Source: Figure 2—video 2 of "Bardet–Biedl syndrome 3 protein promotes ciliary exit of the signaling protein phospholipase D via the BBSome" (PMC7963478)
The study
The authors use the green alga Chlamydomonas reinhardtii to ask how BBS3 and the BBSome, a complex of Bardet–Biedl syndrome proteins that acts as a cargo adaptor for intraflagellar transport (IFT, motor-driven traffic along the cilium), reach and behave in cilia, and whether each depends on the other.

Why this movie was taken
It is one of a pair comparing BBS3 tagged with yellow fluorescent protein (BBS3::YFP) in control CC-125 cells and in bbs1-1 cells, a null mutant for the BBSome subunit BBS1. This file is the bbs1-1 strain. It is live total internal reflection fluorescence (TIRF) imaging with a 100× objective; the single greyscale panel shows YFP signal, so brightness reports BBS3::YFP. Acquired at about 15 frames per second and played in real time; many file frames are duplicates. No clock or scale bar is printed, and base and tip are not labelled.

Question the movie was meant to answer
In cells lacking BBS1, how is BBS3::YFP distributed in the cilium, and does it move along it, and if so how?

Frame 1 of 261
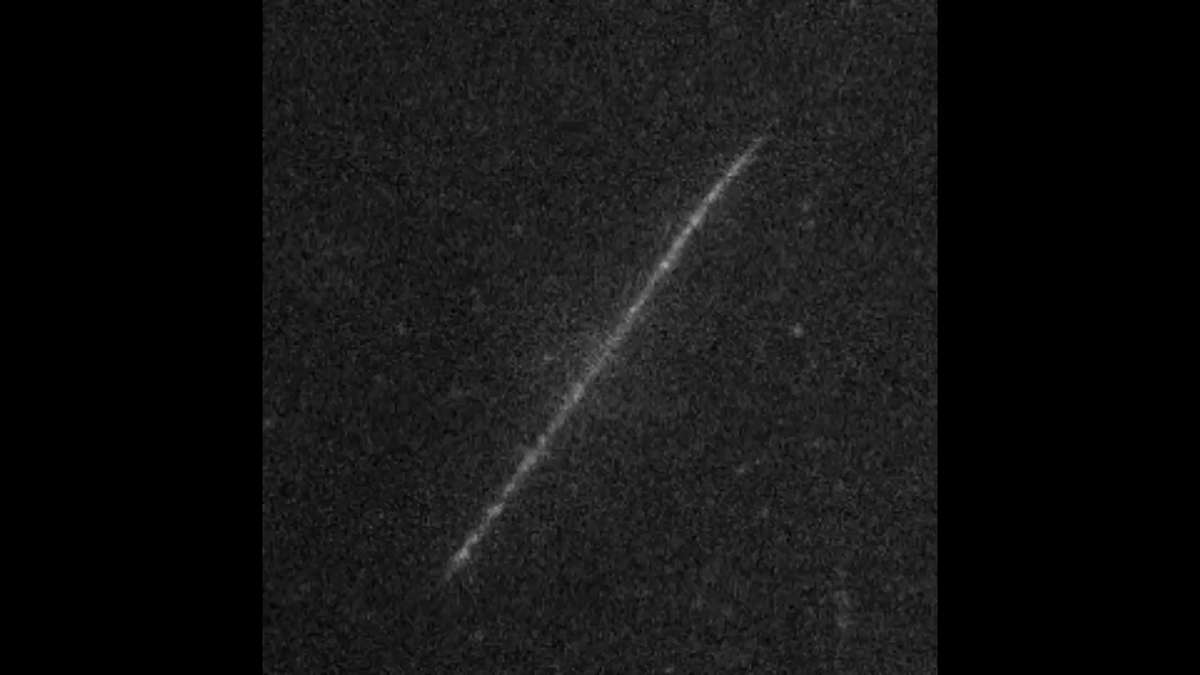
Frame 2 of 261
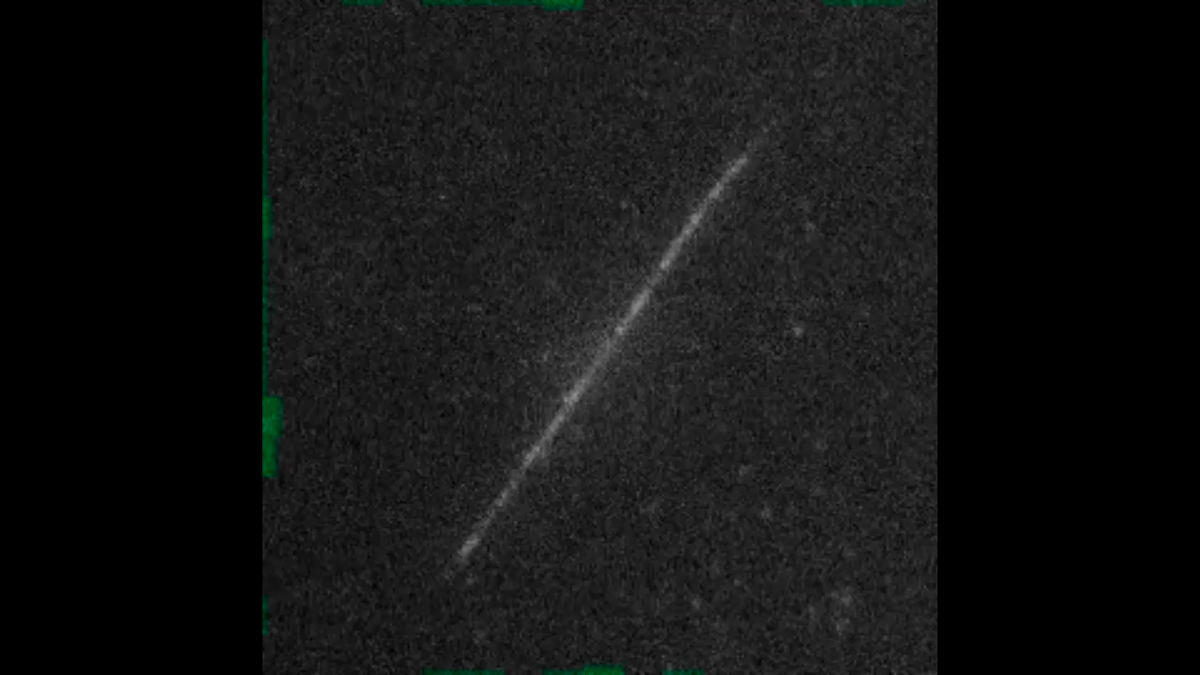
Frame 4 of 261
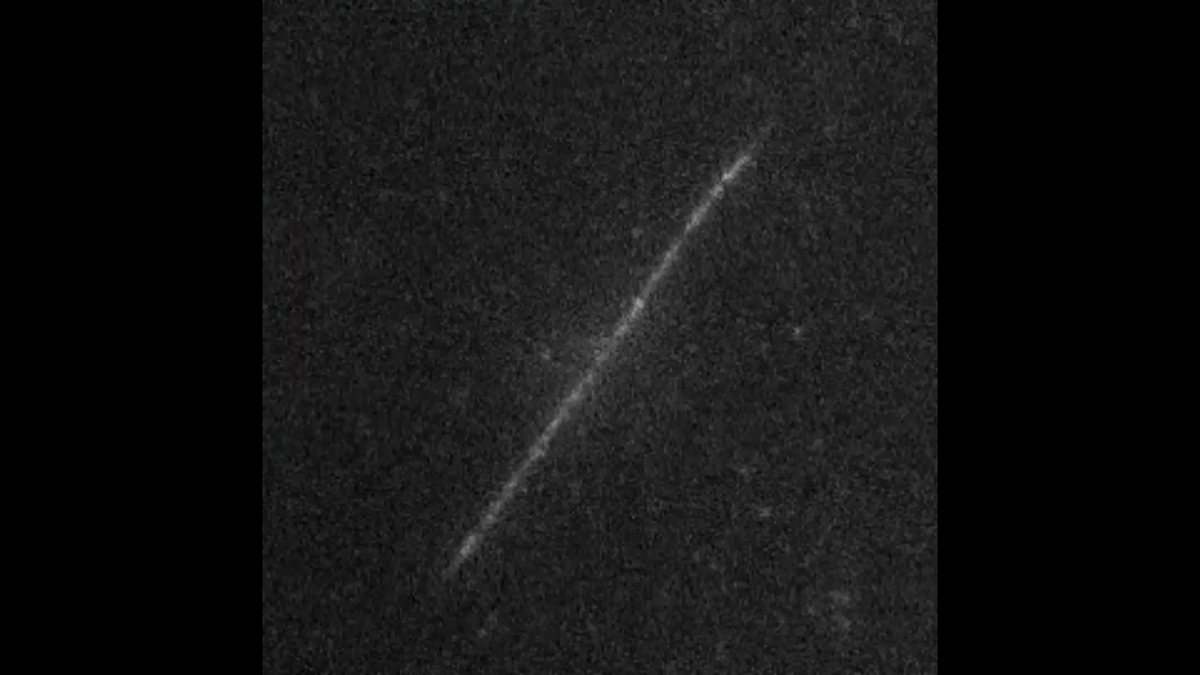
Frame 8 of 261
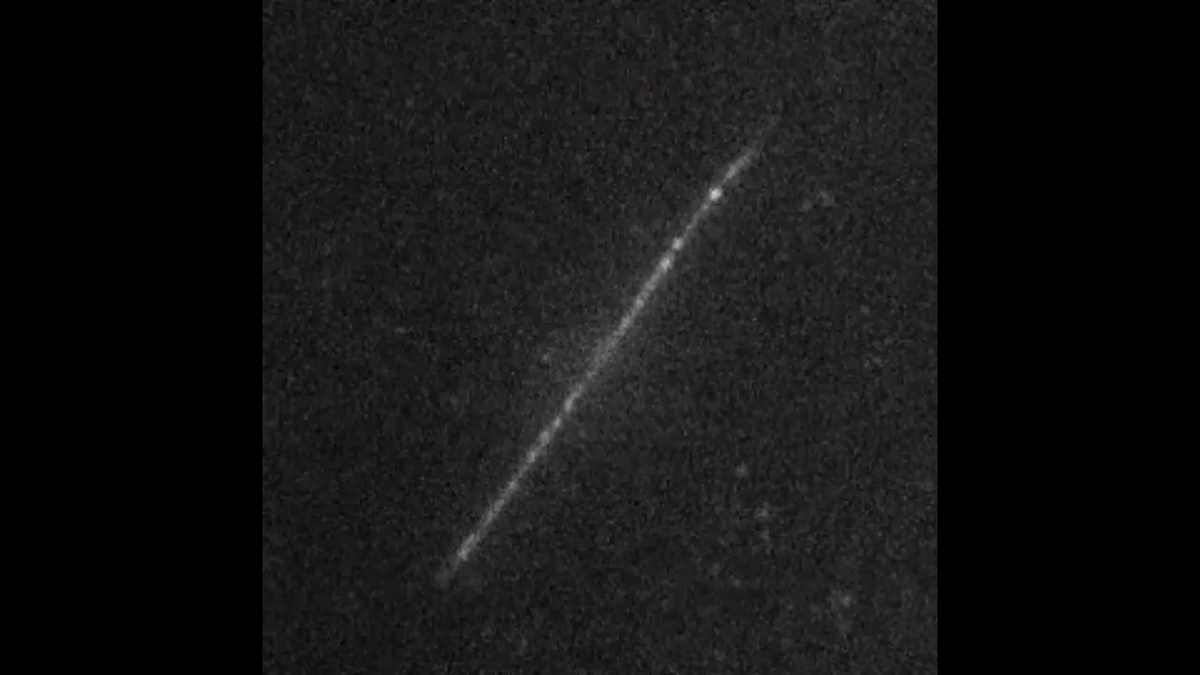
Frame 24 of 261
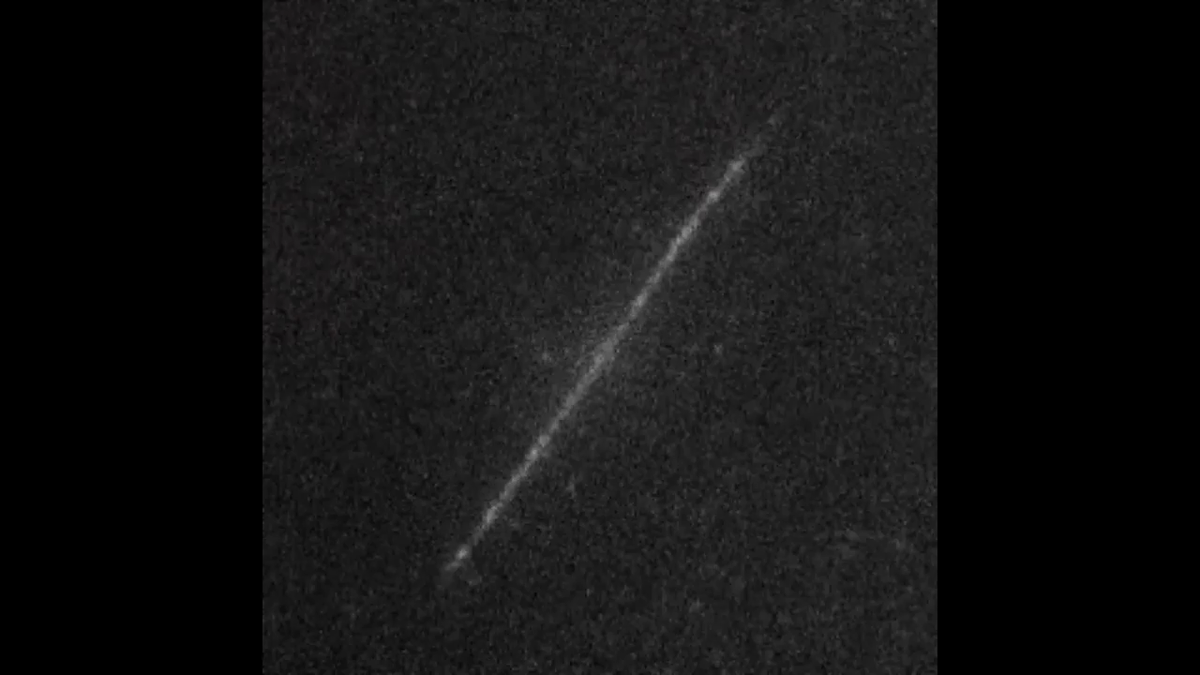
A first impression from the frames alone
BBS3 enters and fills cilia lacking BBS1, as a mixing pool with no convincing IFT run and no tip build-up. Frames show a nearly continuous BBS3::YFP line from start to end. Local groupings dissolve within a few images and no steady sloping track appears. In other work BBS3 recruits the BBSome and binds it partly through BBS1, so an even spread without BBS1 suggests (inference) that BBS3 entry, spread and exit do not need an intact BBSome. This bears directly on the study's question. Rare or dim transport cannot be excluded in such weak signal.

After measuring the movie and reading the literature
BBS3 in BBSome-less cilia looks fixed, not mixing
In the one filmed algal cell lacking the BBSome, the BBS3 protein fills both cilia without obvious motor-driven runs, as the paper says, but its fine bright-and-dim pattern stays put for the whole 9-second movie instead of visibly mixing.

Untested first: this movie has no bleaching recovery, no single-molecule tracking, no IFT channel and no marker of height above the glass. Mixing, exchange and exit of BBS3 therefore cannot be judged. It shows one bbs1-1 cell with two cilia.

BBS3 is a small GTPase that works with the BBSome, an adaptor that hooks membrane cargo onto IFT trains. The first reader saw BBS3::YFP filling BBSome-less cilia without IFT runs or tip build-up, and read it as a mixing pool.

The distribution holds in 2 of 2 cilia: both are lit along their length and dimmer at the tips, at the start and at the end.

The lack of convincing IFT runs holds in 2 of 2 cilia, within limits. BBS5::YFP, processed identically, shows many sloping lines and scores four to six times the anterograde null; bbs1-1 scores about 0.8. Added particles one third as bright as the line are always found, those of 14% usually missed. The retrograde test failed on BBS5 itself, so that negative is weak. Against a clean negative, one of two arms has a small anterograde excess beyond 36 off-cilium lines. I leave it unresolved.

The mixing claim is not borne out. Speckles change from image to image, but no more than noise and compression would give. Under them a pattern persists: correlation 0.28 five images apart, 0.24 eighty apart. First and last thirds match at 0.89 and 0.82 in the two cilia, with null maxima of 0.25. The better pixel simulation is far too weak to make it; a cruder one was not. The CC-125 partner has the same depth, so loss of BBS1 is not needed for it. Its fine detail, however, beats its null only if drift is allowed for, and the Fig 4 movies show a much shallower pattern. Anchored protein and uneven height both remain possible, since pattern and signal bleach together.

The paper already reports the main point. It calls BBS3::YFP 'statically distributed' without IFT in either strain, plots this kymogram in Fig 2G, and shows normal ciliary BBS3 without the BBSome by blot. Fig 3 shows that BBS3 lacking its membrane-binding end stays out of cilia in both strains. Those blots carry the entry conclusion. The loose end is that similar kymographs are later cited for BBS3 diffusing between base and tip, with no mobility measurement found.

Verdict: a published result correctly seen, with 'mixing' replaced by 'fixed over seconds in two cilia, cause undecided'. Low interest.

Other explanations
1. Freely mixing pool (reader), pattern being optical. For: smooth average line; short-lived speckles; shallow pattern in Fig 4 movies; paper's membrane-dependence data. Against: speckles are explained by noise; lasting pattern in 2 of 2 bbs1-1 cilia. About 45%.
2. Pixel, camera or compression pattern. For: upscaled, compressed file; crude simulation reaches 6.6%; off-cilium lines near cell-body haze or glass spots have static shares of 24-35% in some other movies, above the on-cilium share in Fig 4 v1 and v2. Against: in bbs1-1 off-cilium share is only 6%; band-pass simulation at most 0.9% against 5-8%; in Fig 2 v1 the match improves in both arms when a 3 px shift is allowed, as if the pattern moved with the cilium (maximised over shifts, no separate null). About 5% as sole cause in bbs1-1.
3. Dim or rare IFT. For: anterograde excess in 1 of 2 arms, beyond 36 off-cilium lines. Against: not matched in the other arm, no individual track, several speeds tried. Regular BBS5-frequency trains would have to be about 5 counts (14% of line brightness) or dimmer: injected 5-count trains gave z 9-12 at 2 µm/s, data 2 and 4. About 10%, and compatible with either main option.
4. Loss of BBS1 causes the fixed pattern. Against: same depth in CC-125 (14% against 15%, 1 cell each). About 3%.

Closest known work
PMC7963478 (source, opened): nearest, and the same result - BBSome-independent entry, full-length spread, no IFT. It calls the pattern static but concludes diffusion, with no number for either. Left as new: only the measured persistence of the pattern and the detection limit for tracks, in one cell.
PMC7595284 (opened, passages): nearest independent case; membrane-associated CAH6-mNG moves by slow random walk in control and bbs1 Chlamydomonas cilia with rare IFT. Different protein, movement resolved.
PMC10846610 (opened, passages): PKD2-NG has an immobile distal and a mobile proximal ciliary pool; stationary pools are a known kind.
PMC5703605 (opened, passages): IFT25 and BBSome exit; no BBS3 imaging in the passages found.
PMC4518664 (abstract only, in search results): ARL6 and BBSome accumulate in cilia without IFT27.
Xue et al. 2020 and Jin et al. 2010 are cited by the source; neither was opened.

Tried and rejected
Time-shuffled speed spectrum: both bbs1-1 arms looked elevated at most speeds, more anterograde than retrograde, but shuffling destroys short frame-to-frame persistence, so it is not a fair null. Phase-randomised surrogate z scores were over-confident (off-cilium |z| up to 4.5); off-cilium lines became the null, but their brightness and noise are lower than the cilium's. Bleach by position shows no steady base-to-tip trend in bbs1-1 (0.72-0.92 away from the tips; 0.59 and 0.85 at the outermost tips) and says nothing firm on exchange. First surrogate run gave no output. Fig 4 video 3 is low-resolution, used only for pattern stability.

